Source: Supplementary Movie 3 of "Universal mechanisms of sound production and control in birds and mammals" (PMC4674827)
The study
The authors remove the syrinx, the vocal organ of birds, from several species and mount it in a chamber where the air pressure in the bronchi and around the organ is controlled separately. They film it at high speed while it produces sound, to test which physical mechanism drives its vibration.

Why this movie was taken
It is the Barbary dove (Streptopelia risoria) example in a comparison of species with differently built syrinxes. One excised syrinx is shown in a single greyscale view, lit from behind (transillumination); there is no stain or fluorescent marker, so brightness reflects light passing through the tissue. The lateral vibratory masses (LVMs) are the paired vibrating tissues whose inner contours are of interest. The thin dark wires are 18 µm nichrome electrodes for recording electrical impedance (per the caption; the methods give 25 µm). Recorded at 5,000 frames per second, slowed 167 times. No scale bar or clock is given. The last frame is much darker overall.

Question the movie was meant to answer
How, if at all, do the inner edges of the LVMs move and change shape during sound production?

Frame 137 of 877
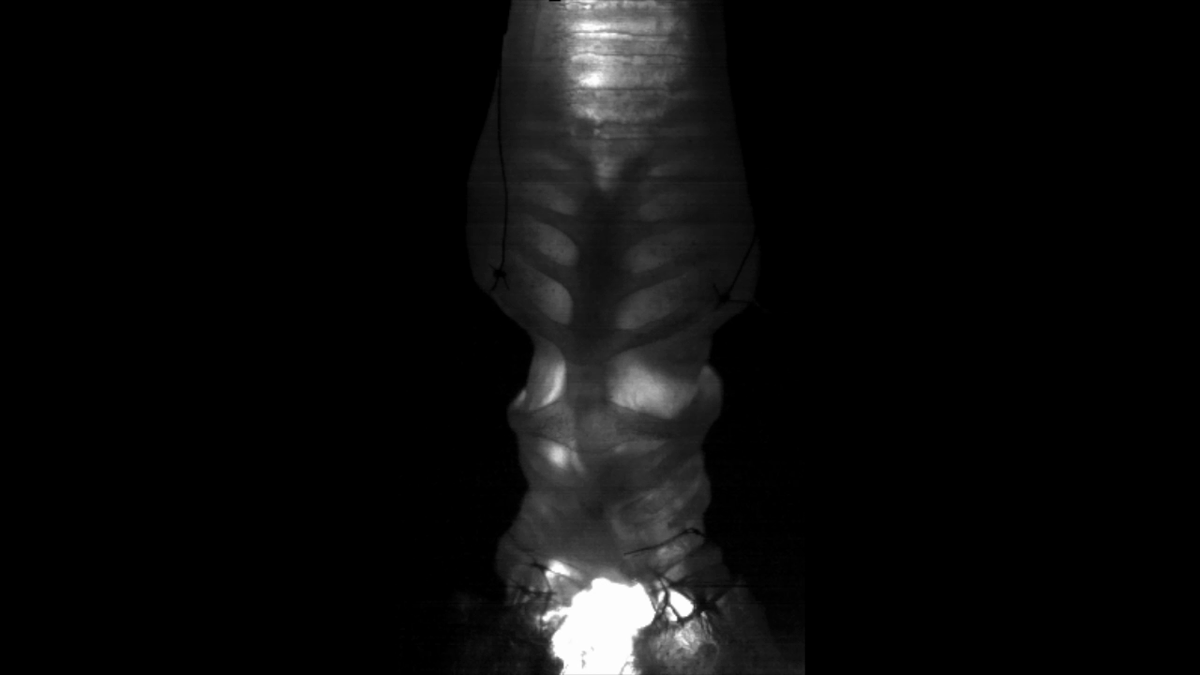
This is the vocal organ of a dove, where the trachea (closely stacked rings) gives way to the two bronchi, tied in at the opposite end. Below the trachea, cartilage bars sweep into a dense midline strut like chevrons, with thinner tissue between them that passes more light. In doves, the paired LVMs lie in the lateral walls near this junction and face each other across the airway. In the living bird, respiratory muscles pressurise the air sacs, the membranes move into the airstream, and syringeal muscles adjust their position and tension. Here there is no nervous input, and the experimenter sets bronchial and external pressure. Any sustained vibration must therefore arise from airflow acting on tissue, either as flow-driven oscillation of the LVMs or, alternatively, with an aerodynamic whistle as the sound source.

In the pigeon, a relative that these authors filmed in the same way, the traced inner LVM edges run from the trachea to the membranous wall below the last bar and meet in the midline behind the lower bars. The dove's LVMs probably lie likewise behind the chevrons, so the two translucent windows below the last chevron are probably only their bronchial end. One window is a narrow crescent and the other broad, which could mean unequal membrane position or simply an oblique mount. The wires on the flanks are probably the impedance electrodes. One frame cannot show whether the tissue is vibrating, or whether the airway is open or closed.

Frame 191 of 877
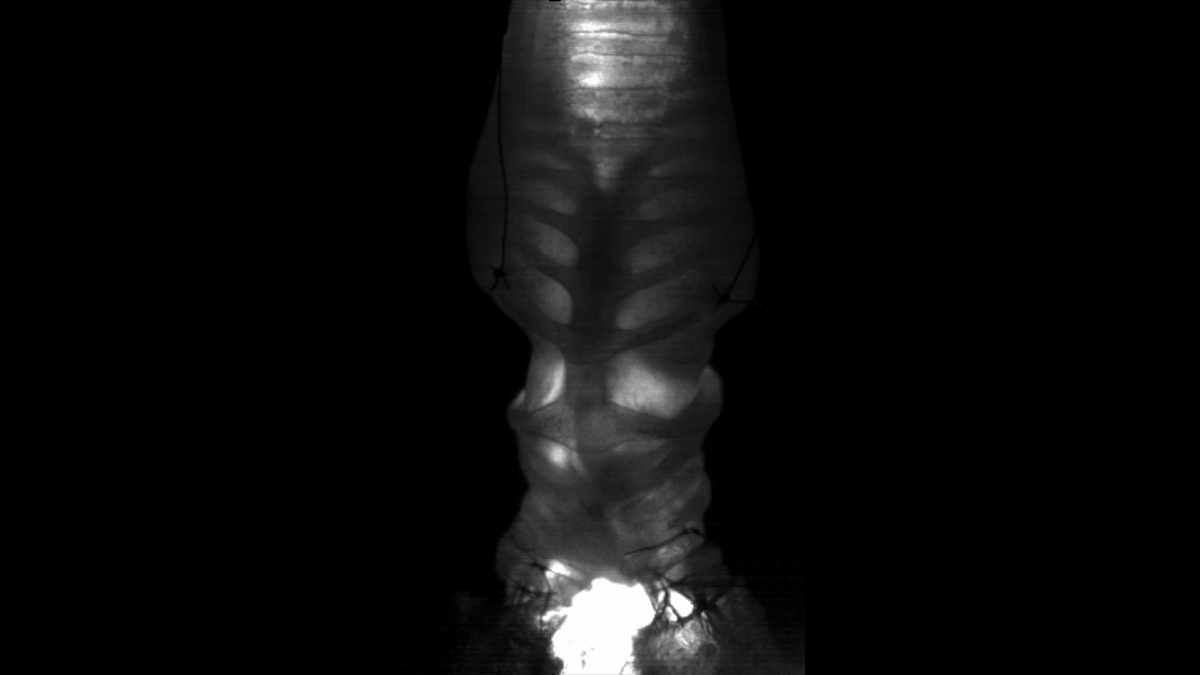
The dove syrinx holds an almost steady posture over this interval, with no oscillation of the LVMs or the surrounding wall. The crescent and broad windows keep their outlines and brightness, as do the cartilage struts. The one trend is a very slow creep: the broad-window-side wall edges outward and the tissue beside the strut at the lowest bar brightens by a few per cent while the backlight stays constant. If each movie frame is one camera frame, about 11 ms passed, so bronchial pressure was probably near constant or rising very gently.

The simplest reading is that the preparation is still below its phonation threshold. In other flow-driven systems such as mammalian vocal folds, oscillation starts only once the airflow feeds tissue more energy per cycle than damping removes, and its amplitude then grows over several cycles. Stillness does not yet rule against tissue vibration or favour a whistle: no sound trace is shown, and a small oscillation could go unseen. The unequal windows persist, consistent with a fixed tilt or asymmetry rather than a moment in a cycle.

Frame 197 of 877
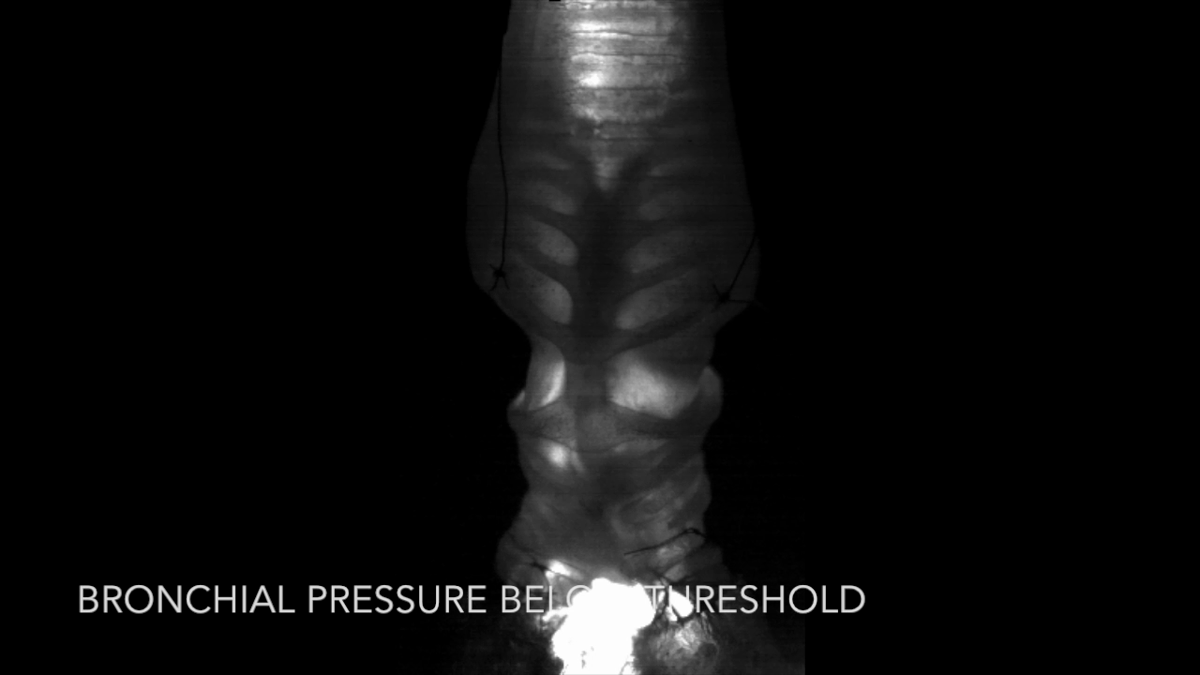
The dove syrinx is still at rest, and the authors' caption now states that bronchial pressure is below threshold, which supports the earlier reading. The LVM region, the cartilage struts and the flanking wall keep the same outlines throughout.

This stillness also weakens the idea that an oscillation was missed by sampling similar phases. If each movie frame is one camera frame, the interval lasts about 1.2 ms. Ring doves coo at roughly 500-600 Hz, so that would cover more than half a cycle, and a large vibration at that pitch should have shifted the membranes between closely spaced frames. A very small one could still be hidden.

Probably any airflow present gives the LVMs less energy than their tissue damping removes, so small disturbances die out. The word "threshold" implies an onset pressure but does not identify the mechanism, since a whistle can also need a minimum flow. This posture is the baseline for judging later LVM motion.

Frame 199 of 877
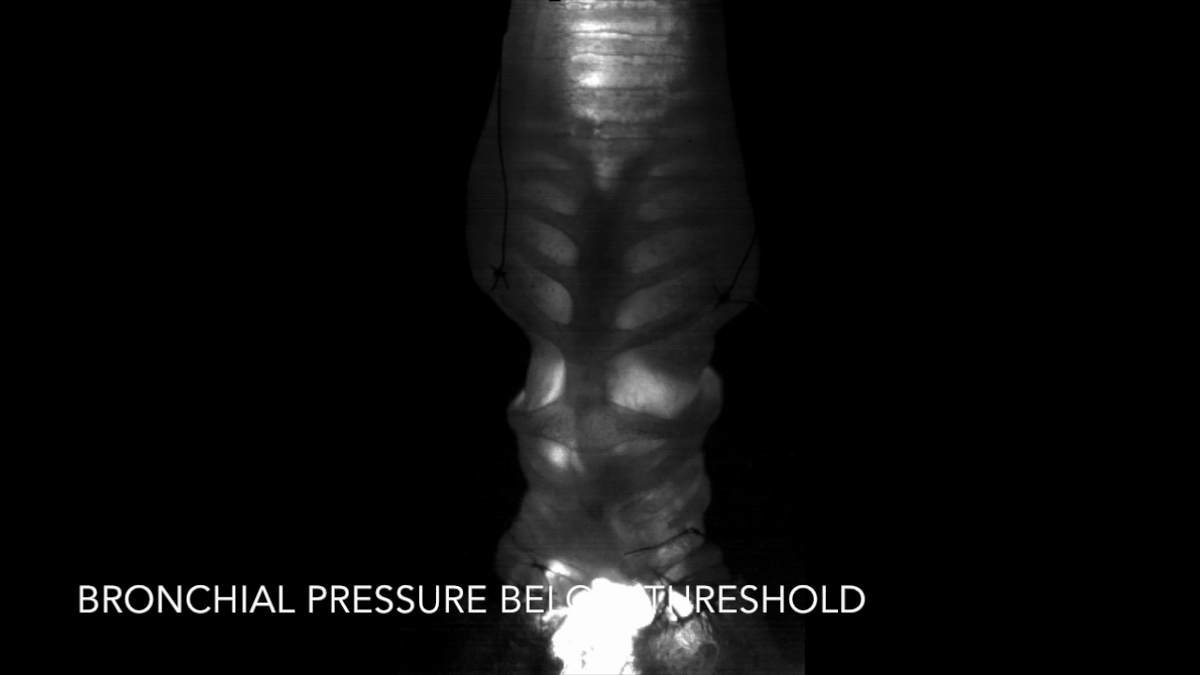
The dove syrinx remains quiet below threshold, with no visible movement of the LVM region. The two membranous windows below the last chevron, the bulges beside them and the cartilage struts all hold their outlines; only the caption has brightened.

A 167-fold slowing of 5,000 frames per second gives about 30 frames per second, so each movie frame is probably one camera frame and this step lasts about 0.4 ms. That is only a fifth to a quarter of a cycle at a typical coo pitch, so it adds little to the earlier evidence for rest. The steady wall posture fits a static balance, in which tissue elasticity offsets the pressure difference across the wall. It does not show whether air is flowing, or which mechanism will operate once the threshold is crossed.

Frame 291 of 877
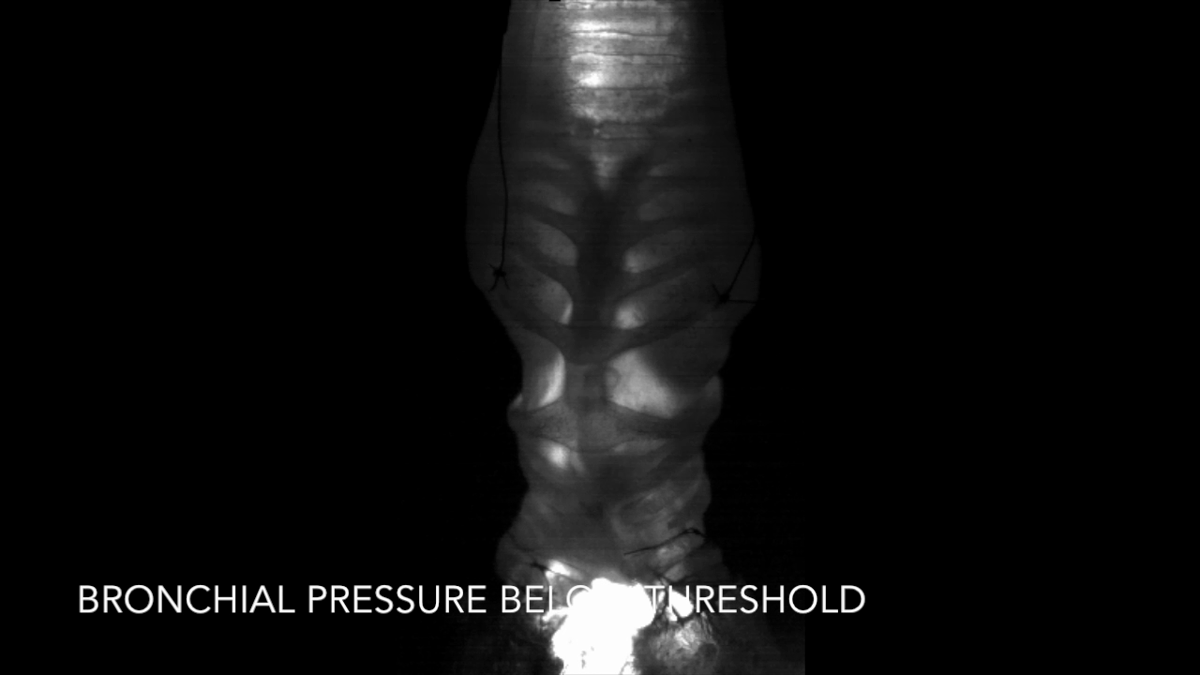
The dove syrinx is leaving its resting posture: the LVMs are probably being pushed apart as bronchial pressure climbs, still below threshold. Beside the midline strut, light breaks through between the lowest cartilage bars, first and more strongly on the side with the broad window, then as a thin sliver on the other. These patches are probably airway gaps opening along the inner LVM edges; in the pigeon, light beside the strut rises as the traced edges separate. The wall below the last chevron bulges outward, mainly on the broad-window side, as inflation predicts, while darker tissue encroaches on that window from its lateral side.

The change builds without visible reversal over about 18 ms and accelerates toward the end, so it looks like a pressure-driven shift rather than oscillation. The unequal timing suggests the two sides differ in compliance or position. An open gap could precede either tissue vibration or a whistle.

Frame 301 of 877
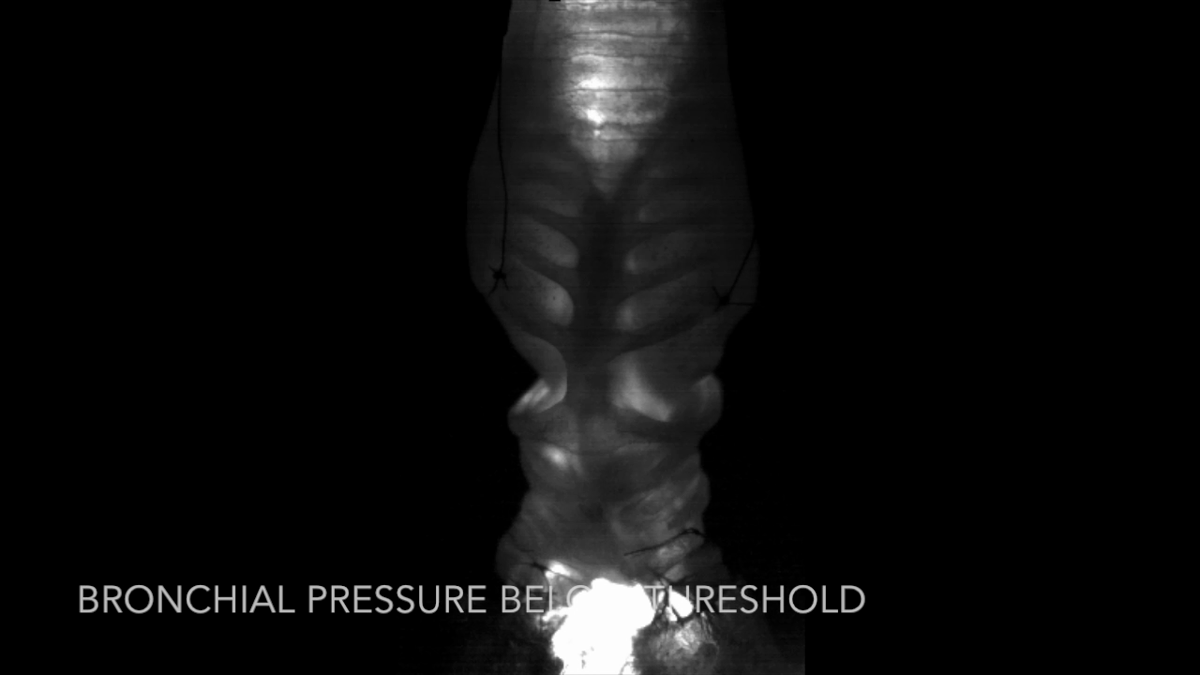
The LVMs have switched from slow spreading to fast, reversing motion, probably the start of oscillation. On the broad-window side, the gaps beside the strut reach their peak in order from the lowest bar toward the trachea within about 1.2 ms, then fade. Light in the lower trachea dips briefly and then fills it down to a sharp V at the top of the strut. Behind this, dark tissue swells across both windows, reducing the broad one to a narrow band and pushing the crescent's light toward its lateral-caudal corner, and the crescent-side waist has already begun to fold inward.

Opening that runs from bronchi toward trachea, with closure following, suggests a tissue wave, so the LVM edges would change shape rather than move as rigid flaps. In vocal folds, such a phase lag lets airflow feed energy into tissue. Redistributed backlight could mimic part of this, and one sequence does not show periodicity.

The motion grows out of the slow spreading without a jump, so the onset looks real rather than a join between clips. The whole interval is about 2 ms. The electrode-bearing flanks barely move, which places the motion in the LVM wall and waist.

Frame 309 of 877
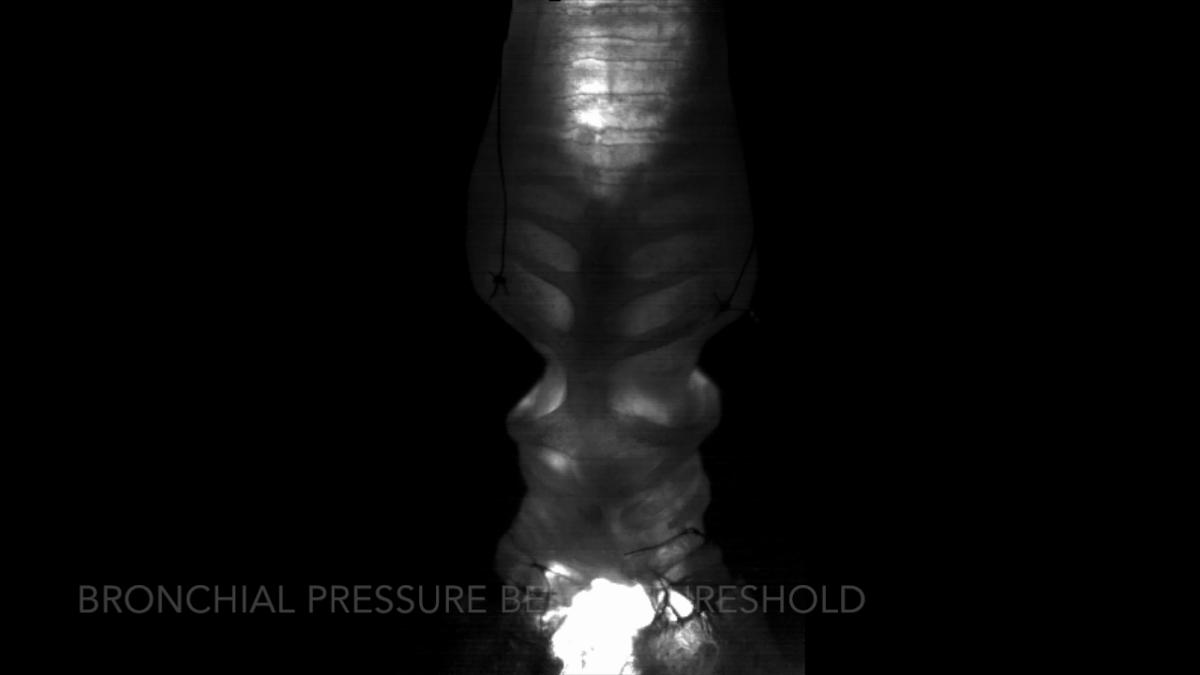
The LVM wall is now pinching inward at its bronchial end, probably the closing phase of a flow-driven movement. Between the last chevron and the bronchial bulges, the lateral wall caves toward the midline on both sides. The bright inner gaps on the broad-window side give way to dim, even light, and the band beside the strut shrinks to the window's caudal edge. In the lower trachea the light does the opposite: it brightens and spreads as the V loses its sharp outline. The bronchial end of the LVMs has thus probably closed while more light reaches the tracheal side, although transmitted light cannot show how far the edges are apart there.

The crescent-side wall folds first and begins to spring back by the end, while the other side is still at its deepest, about 0.4 ms behind. This fast reversal supports oscillation, with the two sides slightly out of step, though 1.6 ms cannot show periodicity. Falling luminal pressure and elastic recoil probably drive the infolding. The electrode-bearing flanks above the waist shift little.

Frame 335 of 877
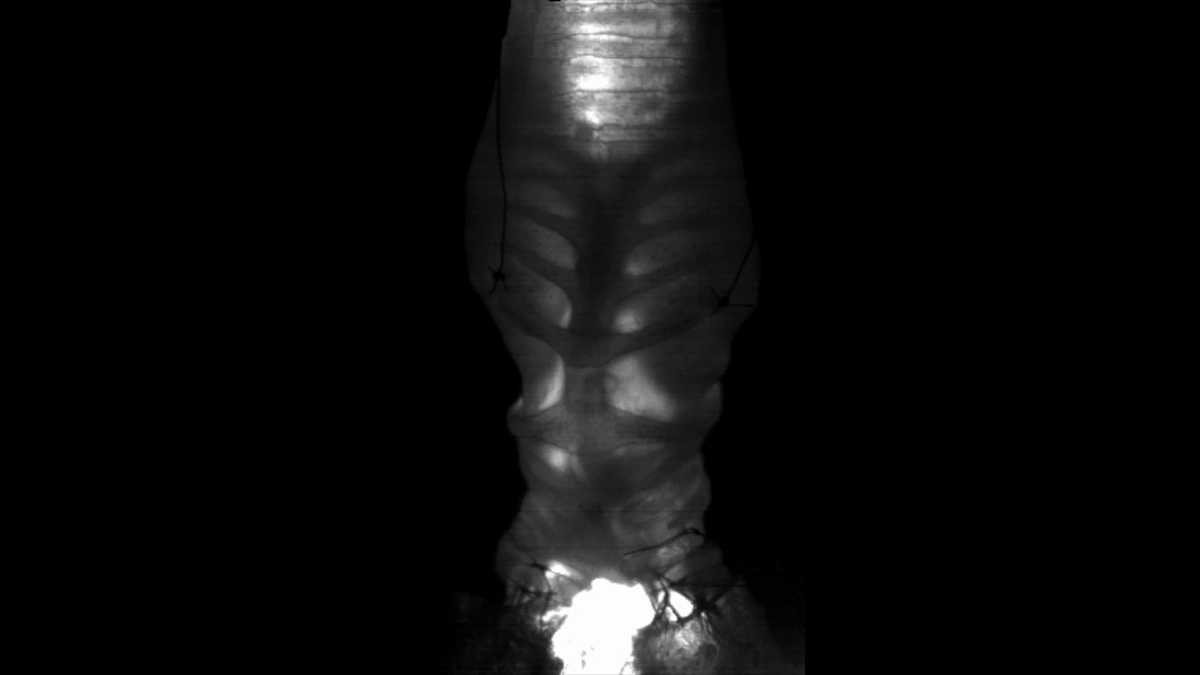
The syrinx is re-inflating from its bronchial end, so the LVM region is being reloaded after the collapse. The pinched waist fills out, with the broad-window side recovering last and a small second dent on both sides partway through. The broad window reopens first; only afterwards do bright gaps reappear beside the strut, again strongest on the broad-window side. Light in the lower trachea withdraws from the strut over the same period. In the pigeon, lower tracheal light falls while the bronchial part of the LVM edges is apart, so this withdrawal does not by itself show that the tracheal edges have closed.

This nearly restores the posture seen just before the fast event, which is the first sign of a repeating cycle. Air is probably building up pressure and parting the LVM edges from the bronchial side upward. The order again fits a tissue wave travelling toward the trachea.

Recovery takes about 5 ms, much slower than the collapse. If each movie frame is one camera frame, the similar postures lie roughly 9 ms apart. One return could still be a single puff and recovery rather than sustained oscillation.

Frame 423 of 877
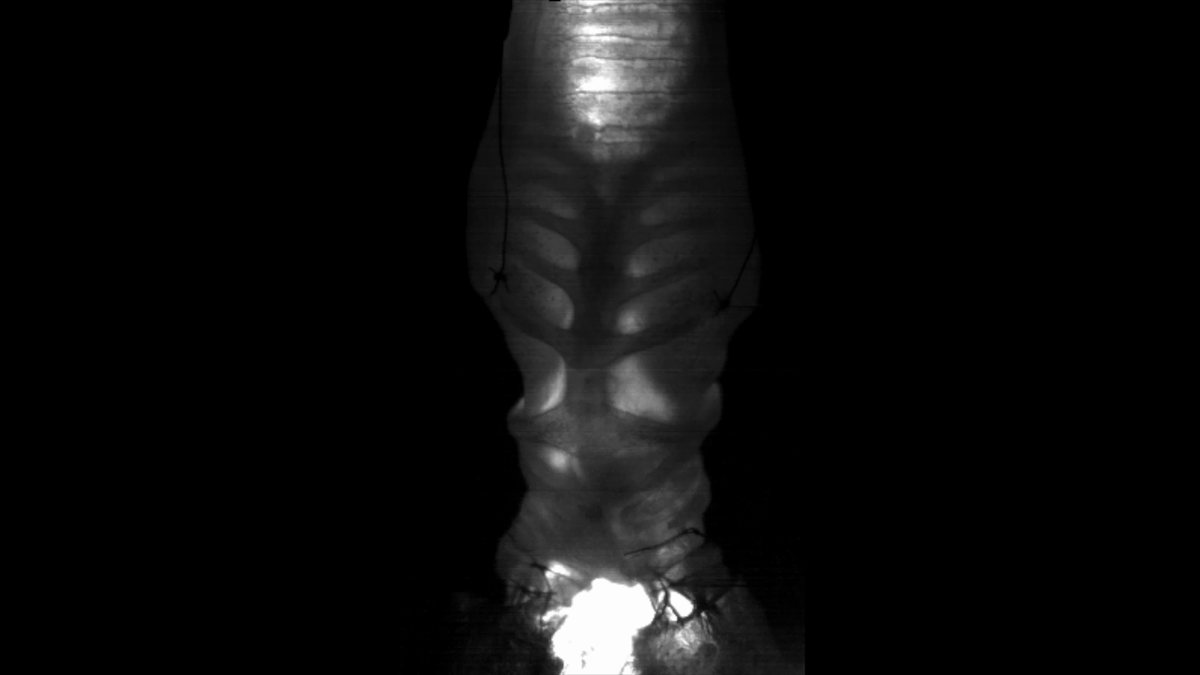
The LVM wall completes a second full event and then runs through a faster, shallower series before reloading. Within the first 3 ms, gaps climb beside the strut from the lowest bars toward the trachea, the V lights up at the top of the strut, and the waist caves in, just as in the first fast event. This is the first repeat, about 9 ms after it, so repeated flow-driven movement is now more likely than a single puff.

The next cycle does not follow on time. Instead the waist at the bronchial end folds and refills three more times, some 3 to 4 ms apart, while the gaps beside the strut stay faint and the lower trachea remains bright. The inner LVM edges nearer the trachea therefore take little part, and the bronchial-end wall probably flutters with too little pressure behind it to drive a full wave. Only in the last 2 ms does the wall refill enough for the bright gaps to return.

The motion so far is self-repeating but irregular, as might be expected of a preparation just past onset. Tissue motion alone does not prove the sound source.

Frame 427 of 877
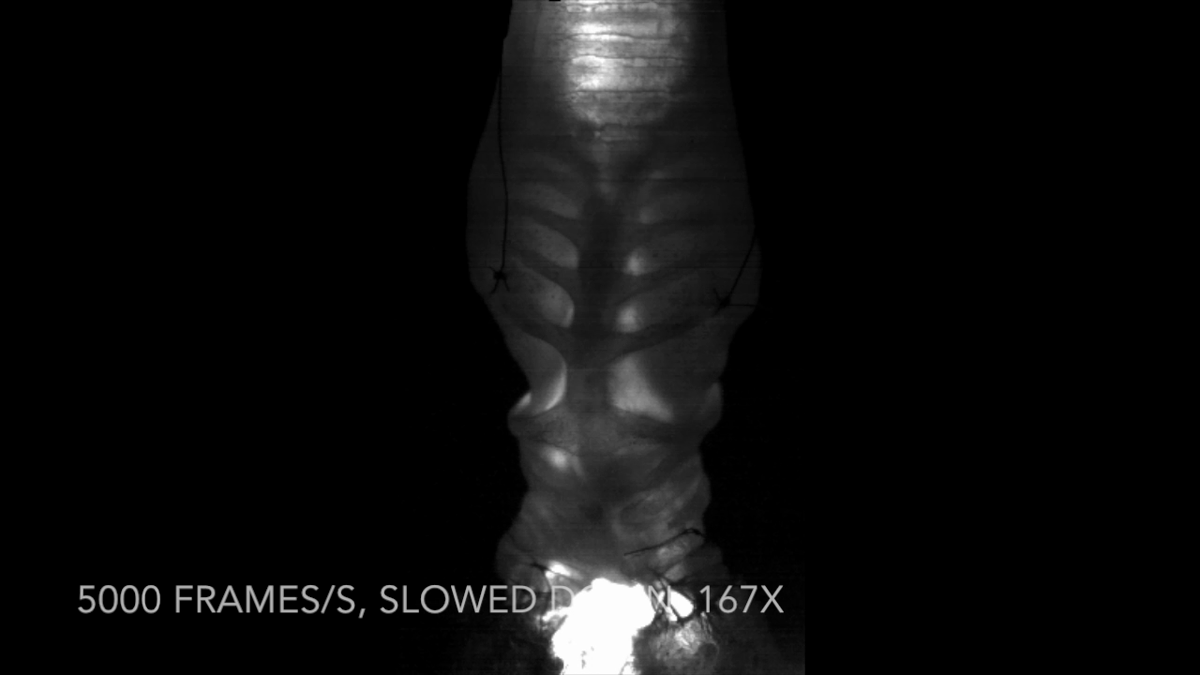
The parting of the LVM edges is now moving toward the trachea while their bronchial ends begin to close, so the two ends are out of phase. On the broad-window side, the bright gap at the lowest cartilage bars persists, and the next gap up contracts into a sharper, brighter spot against the strut, with a fainter one appearing above it. Meanwhile, dark tissue advances across the broad window from its lateral side and the crescent thins.

This repeats the early part of the first fast event and strengthens the tissue-wave reading, because neighbouring levels along the same edge brighten in order. Air is probably wedging the edges apart ahead of the caudal closing. The other side shows no matching row of spots, so left and right remain unequal.

A small glow comes and goes at the top of the strut, while the lower tracheal light falls sharply. Light in the trachea is only an indirect sign of the LVM edges, so whether they have parted there yet is not clear. The interval is about 0.8 ms, too short to show periodicity.

